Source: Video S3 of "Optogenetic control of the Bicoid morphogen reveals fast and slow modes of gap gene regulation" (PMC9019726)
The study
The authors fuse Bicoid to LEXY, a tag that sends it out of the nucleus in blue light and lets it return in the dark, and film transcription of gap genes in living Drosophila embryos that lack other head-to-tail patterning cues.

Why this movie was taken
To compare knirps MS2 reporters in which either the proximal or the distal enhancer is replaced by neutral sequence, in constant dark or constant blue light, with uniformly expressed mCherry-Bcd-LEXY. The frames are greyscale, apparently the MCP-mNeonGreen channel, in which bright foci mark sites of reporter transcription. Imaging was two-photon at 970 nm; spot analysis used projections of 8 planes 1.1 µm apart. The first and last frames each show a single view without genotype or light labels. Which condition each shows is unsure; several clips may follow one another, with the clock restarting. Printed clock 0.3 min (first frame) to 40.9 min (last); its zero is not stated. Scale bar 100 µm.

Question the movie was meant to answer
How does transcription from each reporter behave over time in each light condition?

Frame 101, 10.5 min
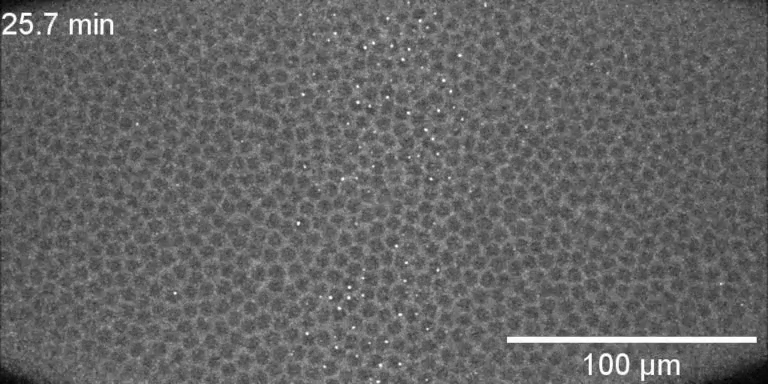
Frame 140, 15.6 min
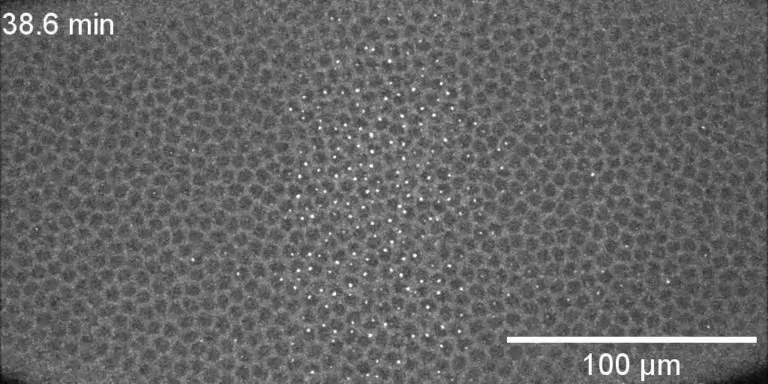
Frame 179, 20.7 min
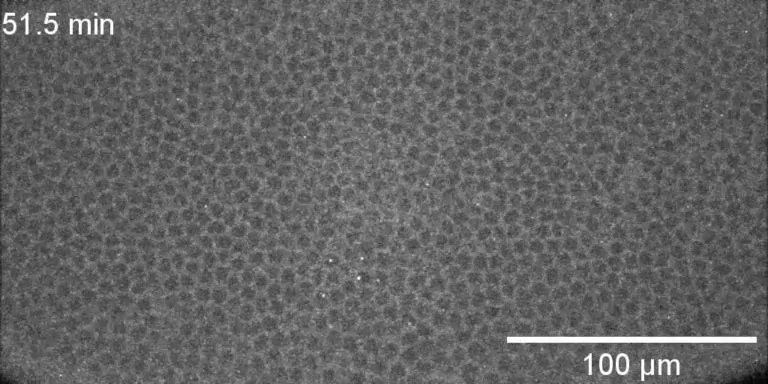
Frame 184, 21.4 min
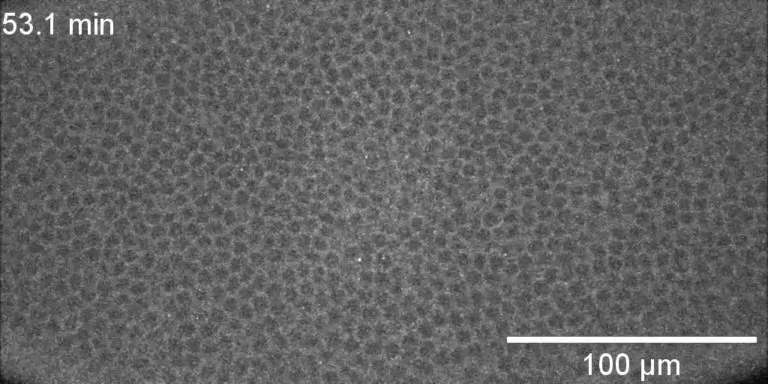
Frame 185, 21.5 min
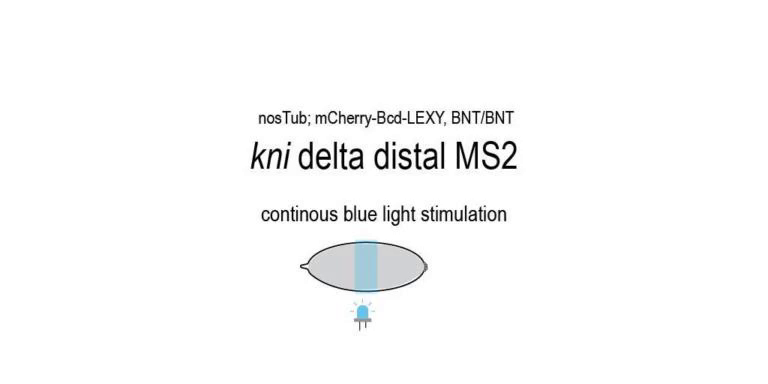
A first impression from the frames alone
Rare foci in the unlit flank follow the same two-phase timing as the lit belt. The flank close-ups show a few foci at printed clock 17.5-23.4 min, almost none at 29-32 min, then more from 38 min, most near 40.9-43.9 min, and almost none by 49.5 min. The belt also peaks, dips, revives and shuts off, with the flank's late maximum perhaps slightly later. Inference: an embryo-wide developmental timer sets when the distal enhancer can fire, while nuclear Bicoid (or a repressor it induces) sets how often it does. This would separate timing from position and make a light-driven timer unlikely. Counts are small, and embryo-wide depth changes could produce the same coincidence.

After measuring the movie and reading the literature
Dark and lit nuclei share two transcription waves
In one fly embryo, the few nuclei outside the blue-light stripe that switch on a knirps reporter do so in two waves close in time to those of the lit nuclei, and the source paper's own graphs already show two small waves in embryos kept in the dark.

This is one embryo, and nuclear Bicoid and nuclear depth in its flanks could not be measured from the movie. Within those limits the observation holds, and the paper has already plotted its main content.

Bicoid in this embryo leaves nuclei under blue light and stays in them outside the lit stripe. The knirps reporter lacks its proximal enhancer, and Bicoid holds the remaining distal one down, so foci fill the lit belt and are rare in the flanks. The question is whether the rare flank foci keep the belt's timetable.

They nearly do. Right-flank foci per three minutes rise to 53 near 22 min, fall to 6 near 31, rise to 96 near 40 and are gone by 49. The belt peaks at 20 min, halves, peaks at 39 and shuts off. Both flanks show both clusters. Taking the trough from the belt's own dip, 7 of 58 flank tracks fall inside it, fewer than chance (p=0.017). A window chosen from the flank itself gives 2 of 59, but that choice flatters the result. Three checks went the other way: the left flank alone (2 of 15, p=0.26), tracks about 57 µm or more from the belt (2 of 17, p=0.18), and a zero-lag shift test. The late flank peak also comes 3-4 min after the belt's.

Noise does not explain it: it holds at three thresholds, and inverted frames give nothing. Contrast and brightness give no sign of a depth change. Scattered light is not excluded from this movie alone, since late foci thin out with distance.

The paper's averages fill the gap. Figures 6E and S6e show the reporter in constant dark (N=10) with two small humps near 23 and 40 min, and in constant light (N=6) with two large ones near 20 and 40. Starting light at 16.6 min leaves the second peak near 43 min (N=8). A wave set by light onset is therefore already ruled out in print. The kni text does not comment on the two waves.

What drives the waves is untested. A shared timer is one reading; hb also shows two waves and the delta-distal reporter shows one, so no single cause is singled out.

One detail not found plotted is that the second wave lies lower in the view than the first, in belt and flanks. It did not repeat in the full kni clip, so I give it little weight.

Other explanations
1. Scattered blue light makes the flank a weakly lit copy of the belt. For: late foci thin out away from the belt, and among tracks 57 µm or more away the two waves are too few to test (17 tracks, p=0.18). Against: the paper gives 10-12 µm light precision; nuclear Bicoid has a sharp stripe edge in Video S1, though with another construct; S4c shows the same with patterned light; dark embryos show the same humps. Flank Bicoid in this embryo was not imaged in the movie. About 15% as main cause.
2. Depth or focus change. Against: contrast and brightness do not dip, and averages over 6-10 embryos repeat the waves. No nuclear channel, so not fully tested. About 5%.
3. Noise. Against: tracks last a median of about 2 min, inverted frames give none, background is low before onset and after 49 min. Under 3%.
4. Different rows firing at different times rather than two waves in each place. Partly true: rows differ, but all three belt thirds dip and revive. In the flank, counts are too small to show two waves within one row band.

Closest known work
PMC9019726 (source; kni text, Figs 6, S2, S4-S6 opened): same reporter, same two humps in dark and light. It uses separate embryos and does not discuss timing. What is left: the same timing seen side by side within one embryo, a small addition.
PMC4532966 (Bothma 2015; passages opened): kni BAC reporters lacking either enhancer over the first 50 min of nc14. I did not see its curves, so whether distal-only is two-wave there is unknown. No Bicoid control.
PMC11513125 (opened, no keyword match): optogenetic Knirps repression; not kni enhancers.
PMC10065802, PMC6001374, PMC5515579 (search openings only): timer genes; timed Bicoid shut-off.

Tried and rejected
Noise: rejected. Focus or depth: proxies do not follow the waves. Drift: 5 px or less. Splicing: no cut within the clip. The first trough window (27-34 min) was picked after seeing the data; the belt-derived window gives a weaker p=0.017. Zero-lag circular-shift test: not significant. Row shift as a general kni feature: not repeated in full kni. Clock and scale-bar text inflated the first x histogram and was masked later.

